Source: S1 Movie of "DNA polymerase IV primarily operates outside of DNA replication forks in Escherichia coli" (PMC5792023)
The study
The authors use single-molecule-sensitive time-lapse fluorescence microscopy in live Escherichia coli to study DNA polymerase IV (pol IV, product of dinB), a translesion polymerase, after DNA damage.

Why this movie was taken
It is the basic time-lapse of labelled pol IV in cells exposed to ciprofloxacin, an antibiotic that inhibits DNA gyrase and damages DNA. Cells make pol IV fused to the yellow fluorescent protein YPet (DinB-YPet) from the native chromosomal dinB locus; the exact strain is not given for this movie. They sit on the coverslip of a flow cell at 37°C in rich medium, switched at t = 0 to medium with 30 ng/ml ciprofloxacin. One greyscale panel, apparently the DinB-YPet channel (bright-field was also recorded but is not seen in the frames checked). Freely diffusing molecules blur across the cell; DNA-bound ones should appear as spots. One frame every 5 min; the printed clock (hours:minutes) runs 00:00 to 03:55, although the caption says 180 min. Scale bar 10 µm.

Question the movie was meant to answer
Do the amount and distribution of DinB-YPet signal, and the cells themselves, change over time in ciprofloxacin, and if so when and how?

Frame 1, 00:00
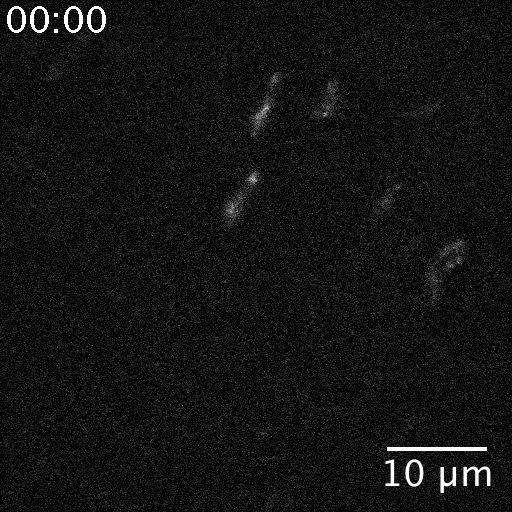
These E. coli are at the start of their ciprofloxacin exposure and hold only a small pool of DinB-YPet. The protein appears as a faint haze through rods roughly 5–7 µm long, some of which may be pairs of cells joined end to end. Because the fusion is made from the native dinB locus, its brightness tracks how much pol IV the cell has made, while its sharpness hints at whether molecules diffuse or sit on DNA.

From other work, LexA represses dinB in undamaged cells, although a basal amount of pol IV is still made. Ciprofloxacin traps gyrase on cleaved DNA, which stalls forks and can lead to double-strand breaks. RecA filaments on the exposed single-stranded DNA then trigger LexA self-cleavage, switching on the SOS genes, including dinB and the division inhibitor sulA. The experiment asks when pol IV rises, whether it binds DNA, and how the cells change.

At this moment the drug has probably had no time to act, so this is the baseline. Most signal is diffuse; a few brighter patches, one near a cell end, could be bound molecules, but a single noisy frame cannot establish that. Cells differ in brightness, reflecting variable expression or uneven illumination.

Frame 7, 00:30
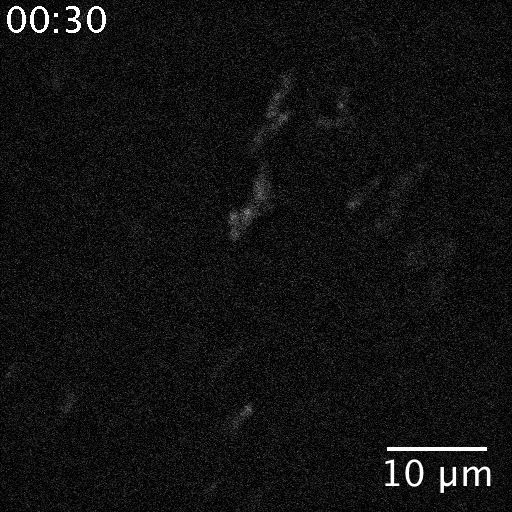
The cells are still growing, but their pol IV pool has not visibly risen, so any SOS induction of dinB is still too weak or too recent to see here. The two brightest rods or pairs go from roughly 6 to 9 µm in total length, and the upper one bends until its halves lie offset. That offset suggests separated daughters pushing past each other, supporting the earlier idea of joined pairs. These divisions may have been under way before SulA accumulated.

DinB-YPet remains mostly a haze, dimmer in the upper pair than at the start. Growth probably dilutes the basal pool, though photobleaching or focus could contribute. A sharp spot appeared at one end of the lower pair at 00:10 and was gone by 00:15; weaker spots elsewhere were equally brief. They could be molecules briefly held on DNA, but so few events cannot show a damage response. Some additional rods have probably settled from the flow, so a fuller field does not mean induction.

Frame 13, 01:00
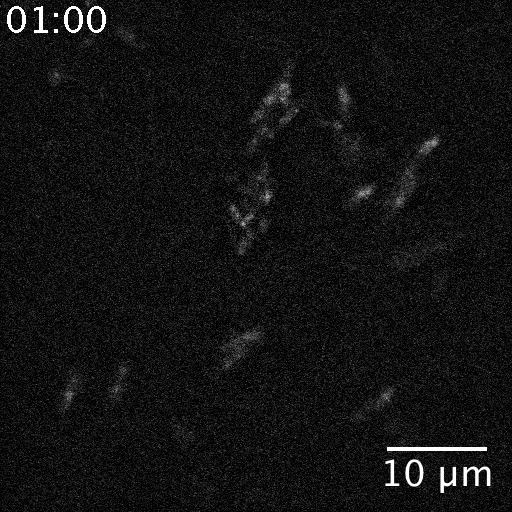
Several cells now seem to hold more DinB-YPet, probably the first visible sign of SOS induction of dinB. The best evidence comes from rods that stay in place: the long rod or pair to the right of the main groups and a faint pair below them both brighten, mostly after about 00:45. The rise is modest and uneven, and sharper focus could explain part of it. Cells arriving or leaving, such as the one beside the lower group, say nothing about expression.

Within the two main groups, the haze gives way to short strands and compact spots, clearest from 00:50. Some pol IV may now be held on DNA, but the spots shift between frames, and crowded or overlapping cells could look similar.

Both groups spread from bent chains into clusters of several short segments, so growth and probably division continued. Obvious filaments are absent, which suggests any SulA block is not yet widespread.

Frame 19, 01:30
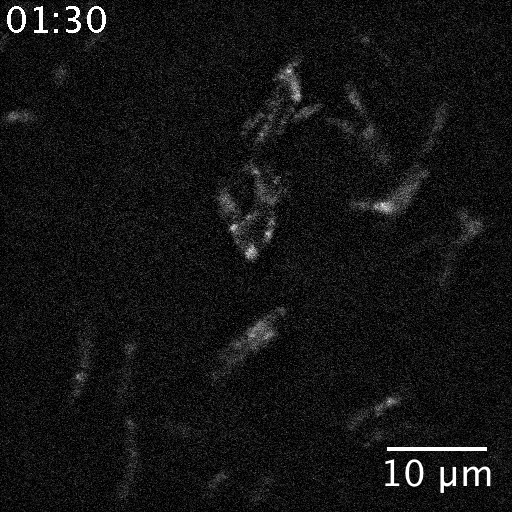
The cells are now elongating with little clear sign of division, as expected if SulA is blocking FtsZ while growth continues. The faint pair below the main groups lengthens from about 6 to 10 µm, and the leftmost rod roughly doubles from 4 to 8 µm without an evident gap. These may be early filaments, but unseparated daughters are possible without an outline of the cell envelope. The long rod to the right does show a gap between its two parts, so some division probably still finished. The lower group opens into a ring as its growing cells push one another outward.

DinB-YPet stays level or rises modestly in these enlarging cells, most clearly in the faint pair. Synthesis must therefore at least match dilution, strengthening the case for SOS induction of dinB.

Sharp spots come and go within 5 min, including two in the upper group at 01:25, consistent with brief DNA binding. The broad bright patch at the ring's lower tip looks too large for a single bound molecule, and may be overlapping or tilted cells.

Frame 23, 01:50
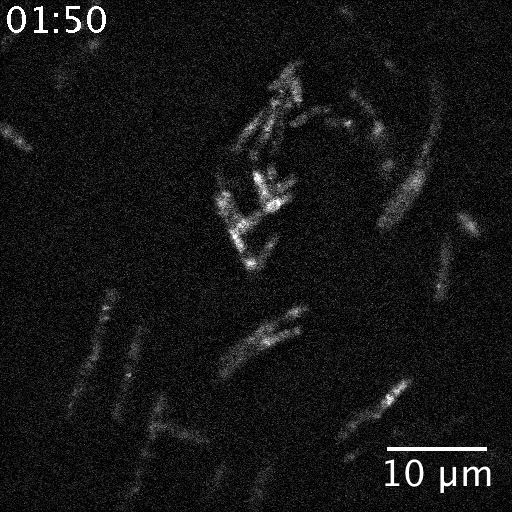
The cells keep elongating while their pol IV pool rises, strengthening the case for ongoing SOS induction of dinB alongside a SulA division block. The leftmost rod reaches about 14 µm from 9 µm without a clear gap, now a good candidate for a filament, although unseparated cells remain possible. DinB-YPet increases most in the lower group, where hazy, spotted cells become evenly bright rods by 01:50. The lower-right rod or pair also lengthens and brightens, mainly in one half, so its two parts may be separate cells with different pol IV content or focus. The leftmost rod stays dim, so the response is uneven.

Much of the new signal fills whole rods, as expected of diffusing molecules. In the pair below the lower group, two sharp spots near the rod ends at 01:45 fade by 01:50, suggesting brief binding at most, while a third keeps nearly the same place; that could be longer binding or fresh molecules at one site.

Growth also rearranges neighbours. In the V to the right, one arm swings round to lie alongside the other by 01:45. That arm was a separate short rod at 01:00 whose end later met its neighbour, so this is one cell pivoting on a contact rather than a joint within a chain. The persistent bright patch at the lower group's tip lies where two rods meet, favouring overlap over bound protein.

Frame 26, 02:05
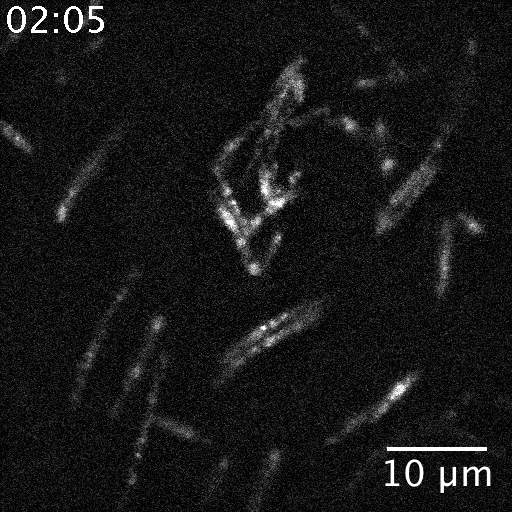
The cells keep growing without clear new division, so filamentation is advancing, while their pol IV still creeps upward. The pair below the lower group lengthens from about 12 to 13 µm overall, and the leftmost rod bends and reaches about 14–15 µm. Across the field the cells brighten by only about a tenth, but they enlarge as well, so pol IV synthesis must slightly exceed dilution, as expected of continuing SOS expression. The short rod to the far right gains most, brightening by about half as it lengthens from about 7 to 8 µm, though better focus may contribute. A long rod that appears at the upper left between 02:00 and 02:05 has arrived rather than grown there, so it is not evidence of induction.

The pair below the lower group now shows compact spots against its haze from 01:55 onward, and a row of them lies along one rod at 02:05. Their positions change between frames, so different molecules may be binding DNA in turn, although sharper focus would also reveal them. Most signal elsewhere remains diffuse. The rounder patch persisting at the end of the bent chain is too broad for one molecule and may be a cell tilted end-on.

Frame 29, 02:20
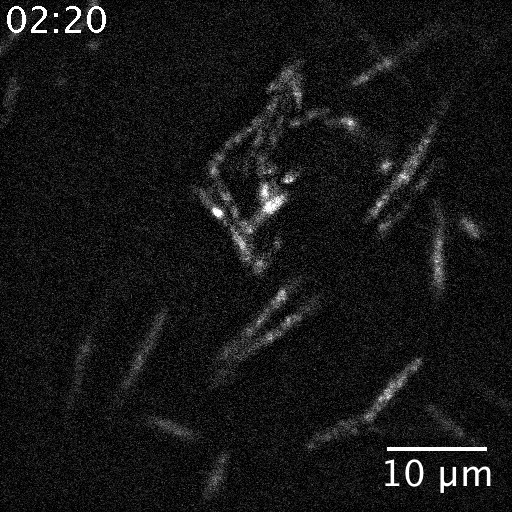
The cells go on growing while their pol IV level holds roughly steady, so synthesis still appears to match dilution rather than produce another jump. The lower-right pair lengthens from about 11 to 14 µm and bends sharply at its junction, supporting the idea that its halves are separate cells or daughters joined loosely. The two rods below the lower group splay apart at one end, confirming that they are distinct neighbours. No clear new division appears. The upper-left rod leaves by 02:20 and the leftmost rod fades; detachment or tilting out of focus is likelier than loss of pol IV.

The row of DinB-YPet spots in the splaying rods does not persist: spots appear at new places in each frame, consistent with brief DNA binding by different molecules. A much brighter spot on the lower group's left arm, alternating with an elongated patch, probably reflects several molecules or a tilted cell. The patch at that group's tip dims as its cells shift, again favouring overlap or tilt.

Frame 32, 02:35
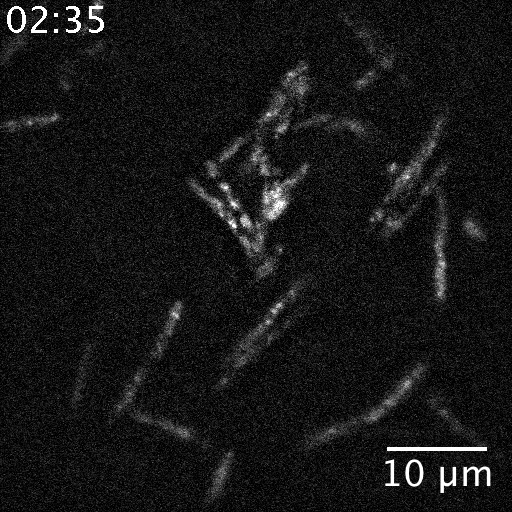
The cells keep elongating without clear new division, and pol IV per cell holds roughly level, so dinB expression still appears to match dilution. The rod just right of the leftmost one goes from about 10 to 13 µm and develops spots along its length; it also sharpens, so better focus may exaggerate both changes. The lower-right pair stays near 15 µm, but its sharp bend relaxes into a smooth arc without a gap. This weakens my case for two separate cells and leaves a single flexible filament possible.

DinB-YPet forms short rows of spots in the rods below the lower group, and their pattern changes every 5 min, consistent with brief DNA binding over a diffuse pool. The very bright spot on the lower group's left arm gives way to several smaller spots by 02:25. One of these, nearer the arm's lower end, sits in almost the same place at 02:30 and 02:35, so it may mark longer or repeated binding, or a cell pole.

At the left edge, a rod alternates between two orientations, probably pivoting on a loose attachment. It was in view together with the longer upper-left rod from 02:05 to 02:15, so they are two different cells and the longer one probably detached.

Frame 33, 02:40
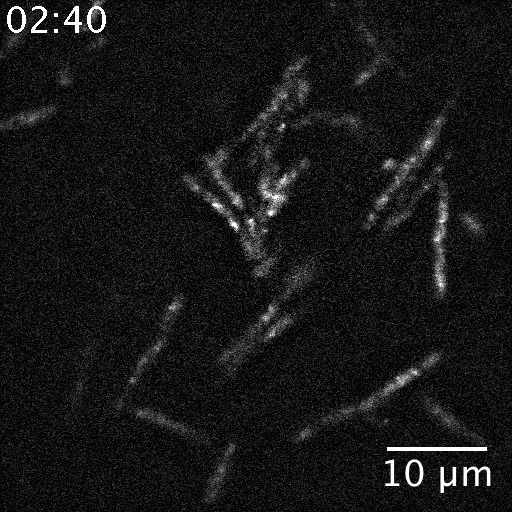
The cells keep lengthening without a clear new division, and pol IV changes little in most of them, so dinB expression still appears to balance dilution. The far-right rod is the exception: its DinB-YPet brightens by about a third along its length, most in the middle, although sharper focus probably adds to this. The lower-right rod goes from about 14 to 16–17 µm as it straightens, still without a definite gap, which favours a single filament. Such a gain is large for 5 min, so better focus at its ends probably adds to it.

Elsewhere DinB-YPet redistributes more than it accumulates. The broad bright patch on the lower group's right arm resolves into thin strands and spots, so it was probably overlapping or tilted cells rather than a pol IV cluster. The neighbouring inner left rod loses its chain of spots and becomes a nearly even haze, while the rods below lose most of their row, consistent with short-lived binding. One spot near the lower end of the outer left arm, however, stays in almost the same place, as it has since 02:30. It could be longer binding, fresh molecules returning to one site, or a cell pole; frames 5 min apart cannot distinguish these.

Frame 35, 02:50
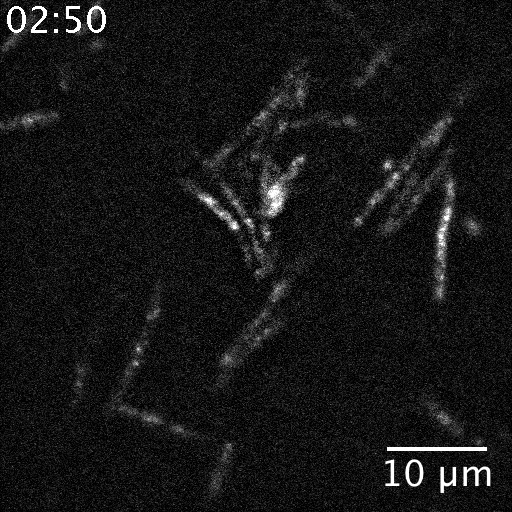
The cells keep elongating without clear new division and their pol IV pool stays roughly level, so synthesis probably still balances dilution. The rod touching the lower end of the spotted left-hand cell extends from about 8 to 10 µm, though better focus may contribute. The long lower-right rod is gone by 02:45. It vanished whole within 5 min, with its pol IV signal intact one frame earlier, so detachment into the flow is likelier than lysis. Its possible filament identity therefore stays unsettled.

In the lower group's outer left arm, the persistent spot now marks the end of an evenly bright segment, with only dim signal beyond. It may be a cell pole or junction rather than long-lived DNA binding, correcting the weight I gave it. The right arm's strands give way to a broad bright oval, again too large for one bound molecule and probably overlapping or tilted cells. Spots elsewhere still rearrange between frames.

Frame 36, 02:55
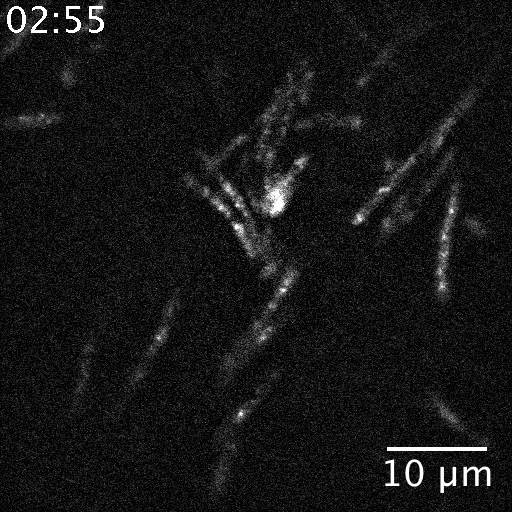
The cells mainly rearrange over these 5 min, and their pol IV content stays about level, with no new rise in dinB expression visible. In the upper group, the long left-hand rod parts into a short piece and a steeper upper portion. A dim break already lay there at 02:50, so these were probably existing neighbours or late-separating daughters rather than a division just completed; some of the length I credited to filaments may be end-to-end cells. The rod beside the spotted left-hand cell apparently swings round its contact with the rod below, as if on a loose hinge.

In the lower group's outer left arm, DinB-YPet is now bright beyond the persistent spot, and the arm kinks there. That favours a junction between two cells, though repeated DNA binding remains possible. The broad oval persists. Elsewhere spots change places again, including new ones along the right-hand rod, consistent with brief binding.

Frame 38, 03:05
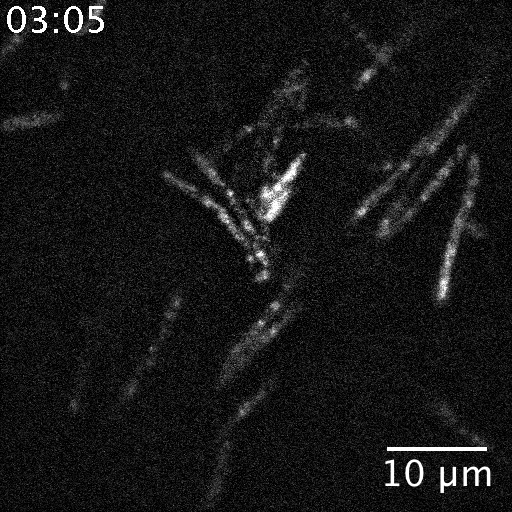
The cells change little in length over these 10 min, and their pol IV content shows no general rise, so synthesis and growth probably remain in balance. The free-standing right-hand rod appears to go from about 13 to 16 µm with no gap, but it already spanned about 16 µm at 02:50. Its upper end had probably dropped out of focus at 02:55 and then returned, so this is no evidence of new growth. DinB-YPet brightens mainly in its lower half, so tilt or focus may contribute there too.

The lower group's broad bright oval resolves by 03:05 into closely packed strands, confirming that it was overlapping or tilted cells rather than one pol IV cluster. The left arms splay outward. In the outer one, the persistent spot is gone and haze runs through its former site, which weakens my case for a cell junction there and leaves a bent filament with temporary DNA binding possible.

Compact spots newly appear where the two left arms converge. They could be bound pol IV, but overlapping cell ends there make one frame inconclusive.

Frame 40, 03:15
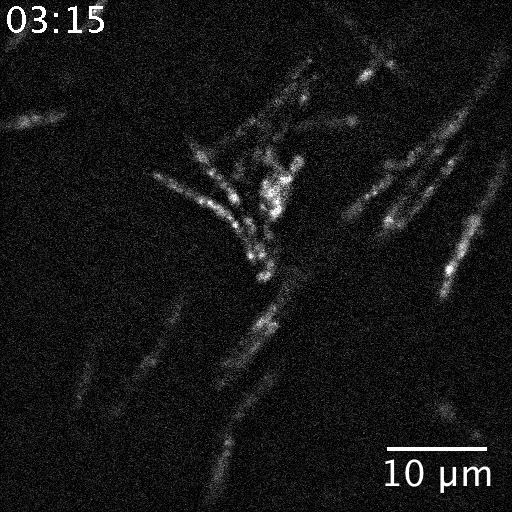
The cells keep elongating and pushing one another apart, with no general rise in pol IV, so synthesis probably still balances dilution. The upper rod of the right-hand bundle stretches from about 19 to 24 µm overall, fast enough that focus may contribute. Its lower piece then lies offset from the rest at 03:15, so at least part of this apparent filament is probably end-to-end cells or overlapping neighbours. A gap also opens in the inner left arm of the lower group, whereas the outer arm curves smoothly without one and remains the better filament candidate.

The far-right rod bends near its middle, with its dimmer upper half swinging outward. The two halves could be separate cells or lie at different depths. Of two bright DinB-YPet spots there at 03:10, only the one nearer its lower end has a close counterpart at 03:15; that could be longer DNA binding or repeated binding.

The lower group's right arm dims, then becomes a contorted patch, probably tilting or buckling cells rather than pol IV loss.

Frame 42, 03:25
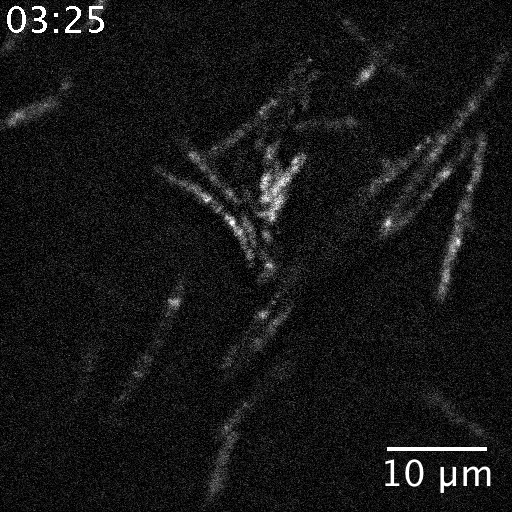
The cells mostly shift and tilt as they grow, with no general rise in pol IV, so dinB expression probably still balances dilution. The far-right rod swings its upper half back into line by 03:20 and then spans about 17 µm without a clear gap, which favours one bent filament over my earlier two-cell reading.

At 03:20 a faint band of DinB-YPet links the upper rod of the right-hand bundle to the rods below the lower group, then fades almost completely by 03:25. It is probably cell body lying out of focus, so visible ends can be false ends. Whether this is one filament of nearly 40 µm or several cells in line is unclear.

The lower group's contorted right arm resolves into parallel strands, confirming overlap. Spots where its left arms converge give way to two adjacent rods, and the far-right rod's spot is not kept at one site, weakening the case for long binding. A bright spot persists in the right-hand bundle, but two rod ends meet there.

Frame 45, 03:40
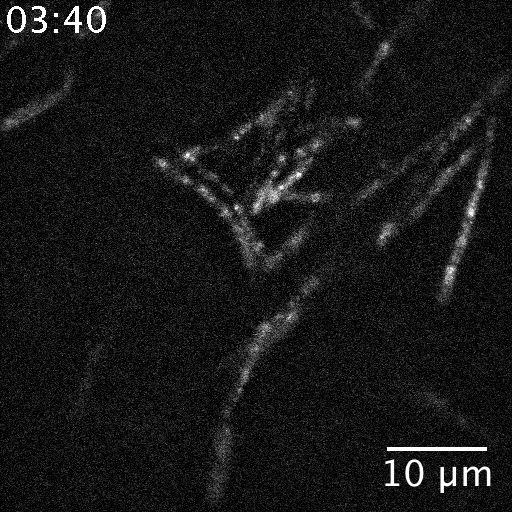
The crowded cells rearrange abruptly as the colony elongates, with no general rise in pol IV. In the lower group, the lower tip curls into a hook by 03:35 while the right arm is packed into a broad bright bundle. By 03:40 the hook has opened into a V and the bundle has splayed into separate rods, one pointing sideways. Growing cells in contact were probably buckled and slipped free. The bundle's high DinB-YPet signal disperses with it, again pointing to overlap.

The far-right rod lengthens from about 17 to 19 µm without a gap, still fitting a filament in which division is blocked. Below the lower group, rods that were side by side now line up as a chain of roughly 25 µm, so its length reflects alignment rather than growth. The spotted left-hand rod is gone by 03:40, having probably detached.

DinB-YPet spots on the outer left arm shift between frames, and new rows appear in both left arms at 03:40, consistent with brief DNA binding, although focus could contribute.

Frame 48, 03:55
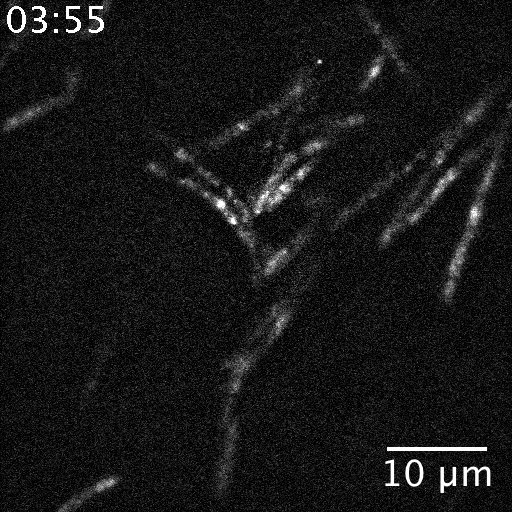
The cells end the movie long and still without clear new division, while pol IV shows no further general rise. The chain below the lower group breaks apart at 03:45, overlaps side by side at 03:50 and realigns with a kink by 03:55, confirming several cells rather than one filament. The far-right rod stays near 20 µm without a definite gap and remains a better filament candidate. Its elongation has slowed: it roughly doubled between 02:05 and 02:50, but has added only about 3–5 µm since, although ends lying out of focus could hide some growth. The sideways rod in the lower group is lost from view by 03:45, probably swinging back or tilting away.

In that group's outer left arm, a strong DinB-YPet spot at 03:50 keeps nearly the same place at 03:55, joined by a second. Longer or repeated DNA binding is possible, but neighbouring cells meet nearby. Most other spots rearrange.

Across the movie, cell brightness, and so pol IV, rises about twofold from roughly 00:45–01:00 to 02:05, then plateaus. Late on, with growth also slowing, a level signal may mean that synthesis has slowed too rather than that fast synthesis balances fast dilution. Transient spots suggest brief DNA binding but cannot establish its cause.

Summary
Ciprofloxacin traps gyrase on cleaved DNA. From other work, the resulting damage activates RecA, LexA cleaves itself, and SOS genes are switched on, including dinB (pol IV) and the division inhibitor sulA. A sulA promoter reporter rose about 170-fold in 180 min at this drug dose (PMC7470938).

At 00:00 the rods or pairs are about 5–7 µm long and hold only a faint DinB-YPet haze. Up to about 01:00 they keep growing and probably dividing. Cell brightness starts to climb between about 00:45 and 01:00, roughly doubles by 02:05, then stays level for almost 2 h. From about 01:30 cells elongate with little clear new division, as expected of a SulA block. The best filament candidate, the far-right rod, doubles from about 8 to 16 µm between 02:05 and 02:50, then slows and reaches about 20 µm. Some other long shapes proved to be cells in line.

While cells enlarge, pol IV synthesis must at least match dilution. Late on, growth may slow too, so a level signal need not mean fast synthesis.

Much of the pol IV stays diffuse. Compact spots become commoner from about 00:50 but mostly rearrange within 5 min, consistent with brief DNA binding. The crowded cells also splay, buckle and slide as they grow.

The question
The movie answers partly. DinB-YPet does increase: compare 00:00 with 01:50 and 02:05. Mean cell brightness then shows no general rise through 02:40, 03:05 and 03:55, although the far-right rod still brightens until about 02:45. Related work found a sevenfold rise in whole-cell DinB-YPet brightness over 180 min in ciprofloxacin, with filamentation (PMC7470938); the smaller change here comes from visible cell regions in display-scaled frames, which miss the dimmest early cells. Distribution changes from mainly faint haze to haze with more spots, about twice as many per cell area by 02:05, but brighter cells, focus and overlap also make spots easier to see. The intense patch at 03:05 is mostly overlapping cells. Cell elongation is clear, whereas filamentation is likely but unproven without outlines. With no untreated control or lexA mutant, the movie cannot show that SOS causes the rise, or that spots mark pol IV working at lesions.

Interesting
Uneven pol IV content. Neighbouring rods differ in brightness, for instance the dim leftmost rod and the lower group at 01:50. Cells may differ in damage or SOS timing. I am moderately sure of the difference, less of its cause, since focus contributes. A second SOS reporter plus a constitutive fluorophore, followed by lineage, would test this.

Spots recurring at one place. Most spots do not reappear at the same place 5 min later, but one on the lower group's outer left arm keeps nearly its place from 02:30 to 02:40, and another from 03:50 to 03:55. They could be repeated recruitment to a persistent damage site, or cell junctions. In ciprofloxacin, pol IV foci often coincide with RecA foci and depend on RecB (PMC7470938), which makes double-strand break repair sites plausible. My confidence is low. Faster imaging with RecA, replisome and membrane markers, plus a pol IV mutant lacking clamp binding, would separate these.

Growth under mechanical constraint. Crowded cells buckle and slip, notably at 03:35–03:40, and others pivot on contacts. Blocked division may leave long, bendable cells that store strain. I am confident of the movement, but its link to filamentation is a guess. Bright-field tracking of wild-type and sulA-deleted cells in the drug would test it, and would show whether elongation really slows after about 02:50.

